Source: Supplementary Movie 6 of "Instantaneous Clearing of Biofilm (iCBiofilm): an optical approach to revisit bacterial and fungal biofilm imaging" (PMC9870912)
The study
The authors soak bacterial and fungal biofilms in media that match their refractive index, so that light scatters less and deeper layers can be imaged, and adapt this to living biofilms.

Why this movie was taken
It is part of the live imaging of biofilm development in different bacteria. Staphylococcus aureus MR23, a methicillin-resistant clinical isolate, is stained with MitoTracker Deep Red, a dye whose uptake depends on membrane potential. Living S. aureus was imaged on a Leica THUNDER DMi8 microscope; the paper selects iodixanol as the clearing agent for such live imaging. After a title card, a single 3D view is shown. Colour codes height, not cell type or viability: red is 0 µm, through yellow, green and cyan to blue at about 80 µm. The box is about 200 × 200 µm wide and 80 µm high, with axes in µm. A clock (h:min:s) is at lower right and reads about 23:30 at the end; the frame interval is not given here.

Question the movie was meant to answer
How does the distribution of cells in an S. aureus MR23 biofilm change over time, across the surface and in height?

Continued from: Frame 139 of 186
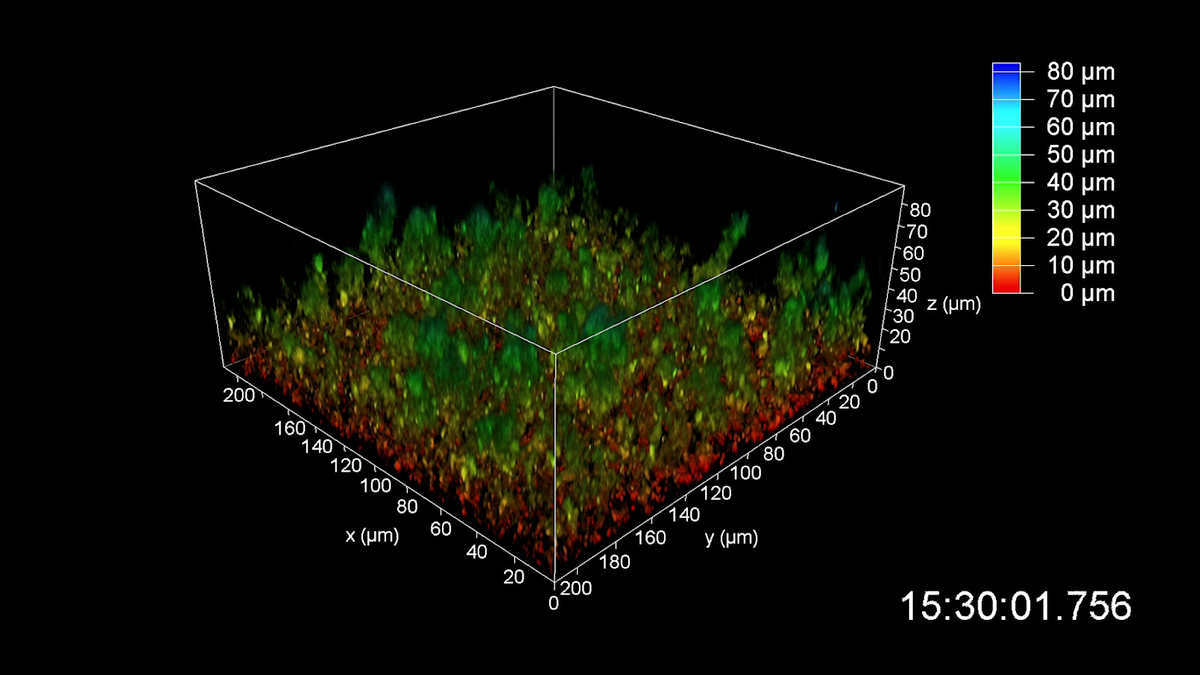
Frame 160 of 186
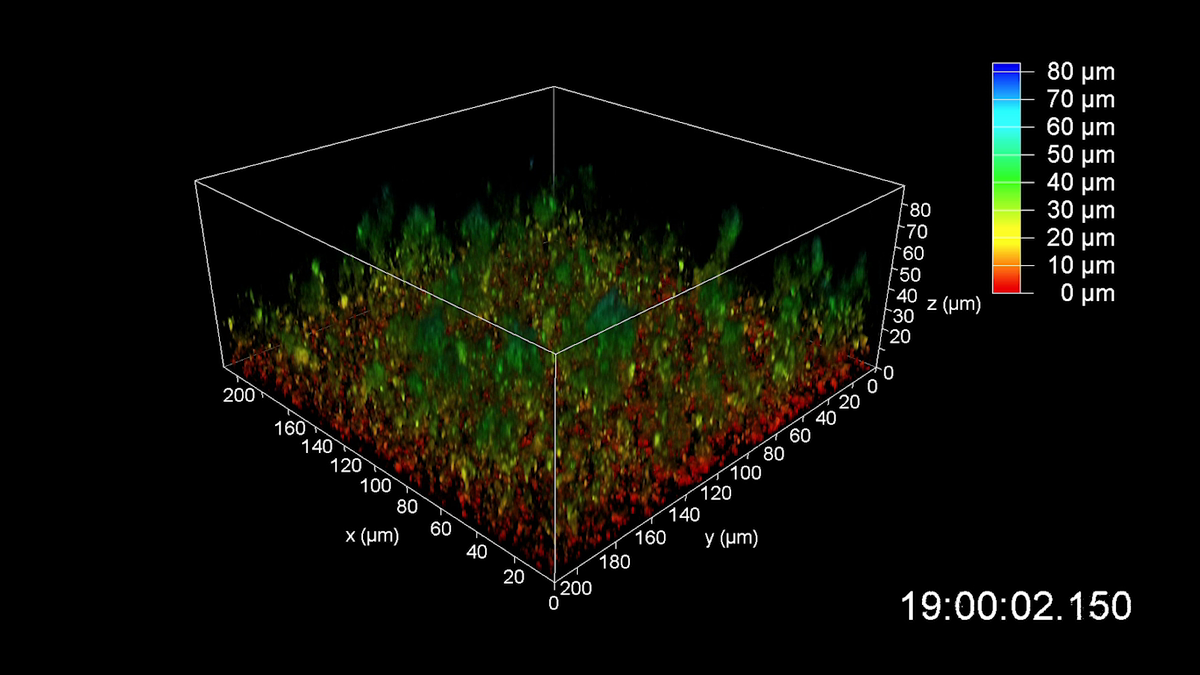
The MR23 biofilm remains on its structural plateau, but its stained population is becoming fainter. From 15:30 to 19:00 the main mounds stay rooted and mostly 30–45 µm high, so their cohesion outlasts any sustained growth. Their signal fades gradually, and the layer between them breaks further into separate specks, with gaps widening to about 9% of the view and more of the 0–10 µm material showing through. Starved or oxygen-limited cocci with weaker membrane potential could look like this, as would dye loss or bleaching. Some cells may also be leaving from between the mounds, but no large detachment is visible.

Small changes in shape continue. The mound behind and to the right of the front clump develops a more pointed crest, perhaps several micrometres higher, through limited growth, capture or deformation. The back-right spire keeps its lean until about 17:40, then partly straightens by 19:00, its tilt easing from about 30° to 20° and its tip returning about 4 µm. It never regains its earlier upright posture. A change in fluid drag acting on a flexible, matrix-held column could explain this, and makes simple sagging under its own weight less likely.

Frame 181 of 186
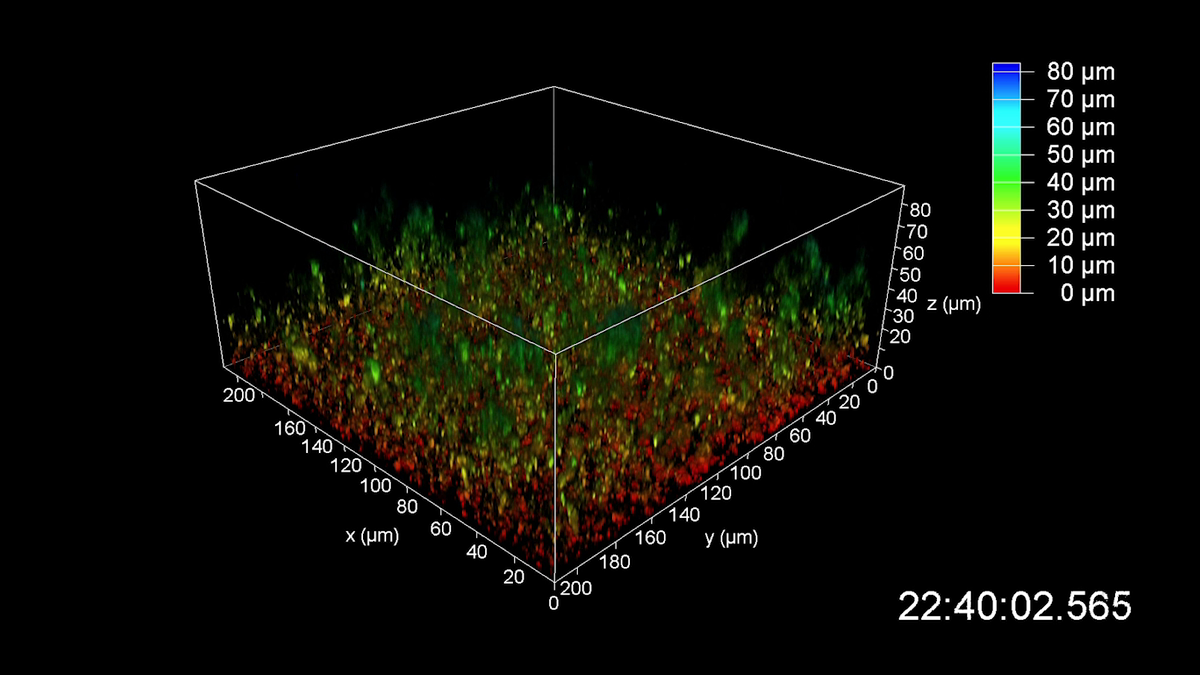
The MR23 biofilm now looks like an aging, static community: its architecture persists while the signal from its upper parts keeps weakening. From 19:00 to 22:40 the main mounds stay in place without building higher, but their outlines become fainter and more diffuse. The pointed mound behind and to the right of the front clump loses its distinct crest gradually from about 19:40, so its late rise was not lasting growth. Shedding or slumping could lower it, but weaker membrane potential, dye loss or bleaching could also hide cells still there.

The back-right spire tips slightly outward again by 20:30, by only about 2 µm, and its lower stalk fades while its tip remains visible. So small a movement fits a flexible, matrix-held column moved by fluid, but is weak evidence by itself.

The lowest cells stay comparatively visible, so the fading is uneven with height. At the left front, a compact cluster brightens between 20:00 and 20:40 on a faint mound that was already there, then persists. It probably caught a small aggregate, though local dye uptake by more energised cells is possible. No large-scale dispersal is seen.

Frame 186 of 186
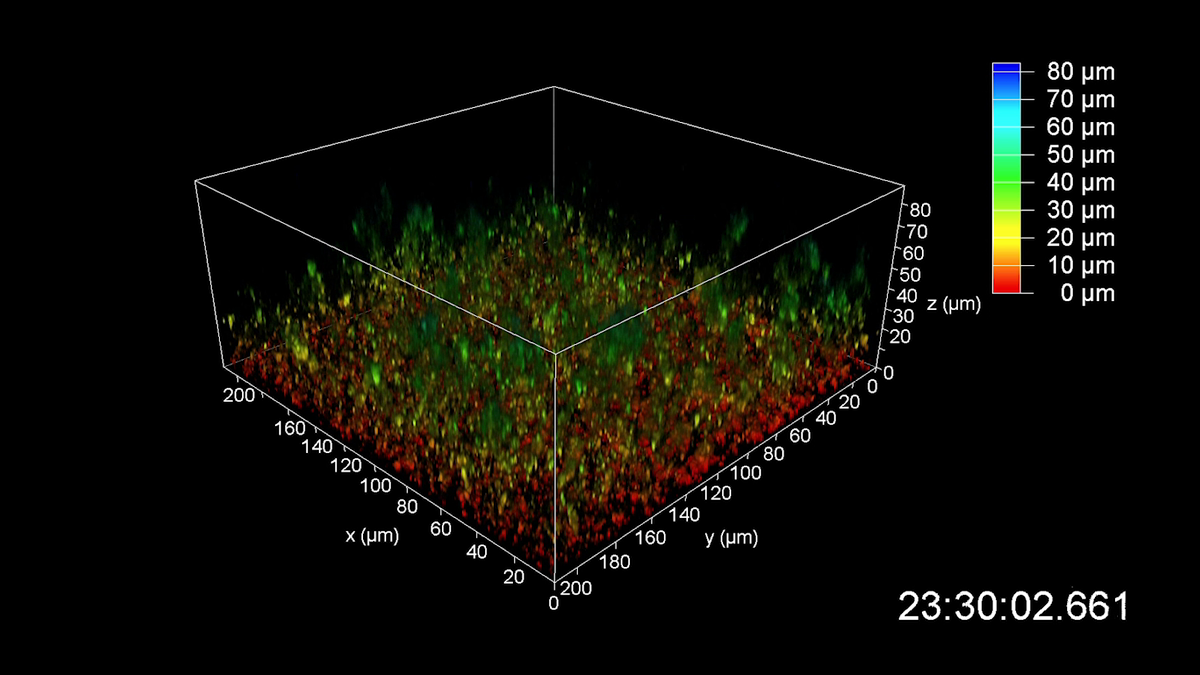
The MR23 biofilm ends the recording on its plateau. From 22:40 to 23:30 the mounds, the leaning back-right spire and the compact cluster at the left front all keep their places, and the upper parts fade only slightly. One small body near 80 µm at 22:50 is gone ten minutes later, so the liquid still carries occasional material, but none visibly attaches.

Over the whole movie, the stained population changed from a patchy layer mostly at 10–20 µm into rooted mounds of about 30–45 µm, with most height gained in the first 8 hours. The base sank on the scale by nearly 10 µm meanwhile, so the taller mounds' height above it more than doubled, from about 16 to nearly 40 µm. Probable division of cohesive cells and capture of aggregates built this relief; the layout then persisted without visible mass dispersal.

The later shift of signal toward the lowest cells is harder to interpret. It continued after about 12:00, when the base had stopped sinking, so focus drift is not its main cause. Nutrient or oxygen limitation could have weakened membrane potential above, but cell loss, bleaching or dye depletion remain possible, so "aging" is an inference. A viability stain or matrix label would help separate these.

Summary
MR23 cocci cannot swim, so their biofilm changes shape mainly through division, adhesion of daughter cells, capture of drifting aggregates and cell loss. At 0:00 the stained cells already formed a dense, patchy layer, mostly at 10–20 µm, with a few clumps at 30–40 µm. By 2:30 neighbouring clusters were merging while the layer stayed low. From 2:30 to about 8:10 many clusters swelled in place into rounded mounds and the gaps between them closed, as expected if cohesive daughters accumulate; the front clump reached about 45 µm by 5:50. Other masses appeared within ten minutes, too fast for division, so they probably arrived as aggregates. After 8:10 upward growth slowed, and from 11:50 the mounds held mostly at 30–45 µm. Nutrient or oxygen limitation is a plausible cause but was not measured. MitoTracker Deep Red signal declined throughout; after about 12:00 the layer became sparse and grainy, especially above, while the lowest cells stayed comparatively visible to 23:30. No mass dispersal was seen.

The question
The movie answers this partly. Stained cells changed from a broad, low, patchy layer (frame 49) to merging clusters (frame 64), then to uneven mounds (frames 83 and 97). Dye-free gaps fell from about 13% of the view to about 1% by 8:30. Most height was gained in the first 8 hours. The whole layer's base sank nearly 10 µm on the scale by about 12:00, most simply focus drift; measured from that base, the taller mounds rose from about 16 to nearly 40 µm, so the build-up is real. The layout then persisted (frames 118–186), while signal weakened above and between the mounds and gaps reopened to about 12%. Because the base was steady after 12:00, drift does not explain this late shift downward; cell loss, weaker membrane potential, dye loss or bleaching could each contribute. The dye also misses matrix and poorly energised cells, and one field without cell counts cannot show how typical this was.

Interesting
1. Aggregates probably help build the relief. The front clump doubled its upper part between 0:50 and 1:00, masses appeared between 1:50 and 2:00, and a spire about 15 µm tall appeared between 9:20 and 9:30; at least parts persisted. I am fairly confident of arrival, less so of the share of biomass it supplied. Mixing two differently labelled MR23 populations would separate captured from clonal mounds; flow rinsing would test the need for suspended material.

2. The back-right spire leaned to almost 30° by 13:50, straightened partly by 19:00 and tipped out slightly by 20:30, staying anchored. It may be a flexible column held by matrix. Confidence is moderate, because this is one structure and the later movements are only 2–4 µm. MR23 biofilm is sensitive to proteinase K and resists DNase I and dispersin B [PMC5797107], so protein, including Eap, is the likeliest glue; controlled flow with proteinase K should release such columns where DNase I should not.

3. The fading is uneven and partly a dye question. Brightness fell from the first hours while biomass rose, at every height; only after about 10:00 did the lowest cells stop fading while the mounds continued. Uniform bleaching does not easily give that, and in the study's SE21 movie the layer stays bright for 24 hours, whereas MR4 fades late; those fields are wider, so light dose may differ. Dye shared among daughters, then weaker uptake above, is one possibility. Confidence is low. Restaining at the end, a constitutive fluorescent protein, a viability stain and an oxygen sensor would help.

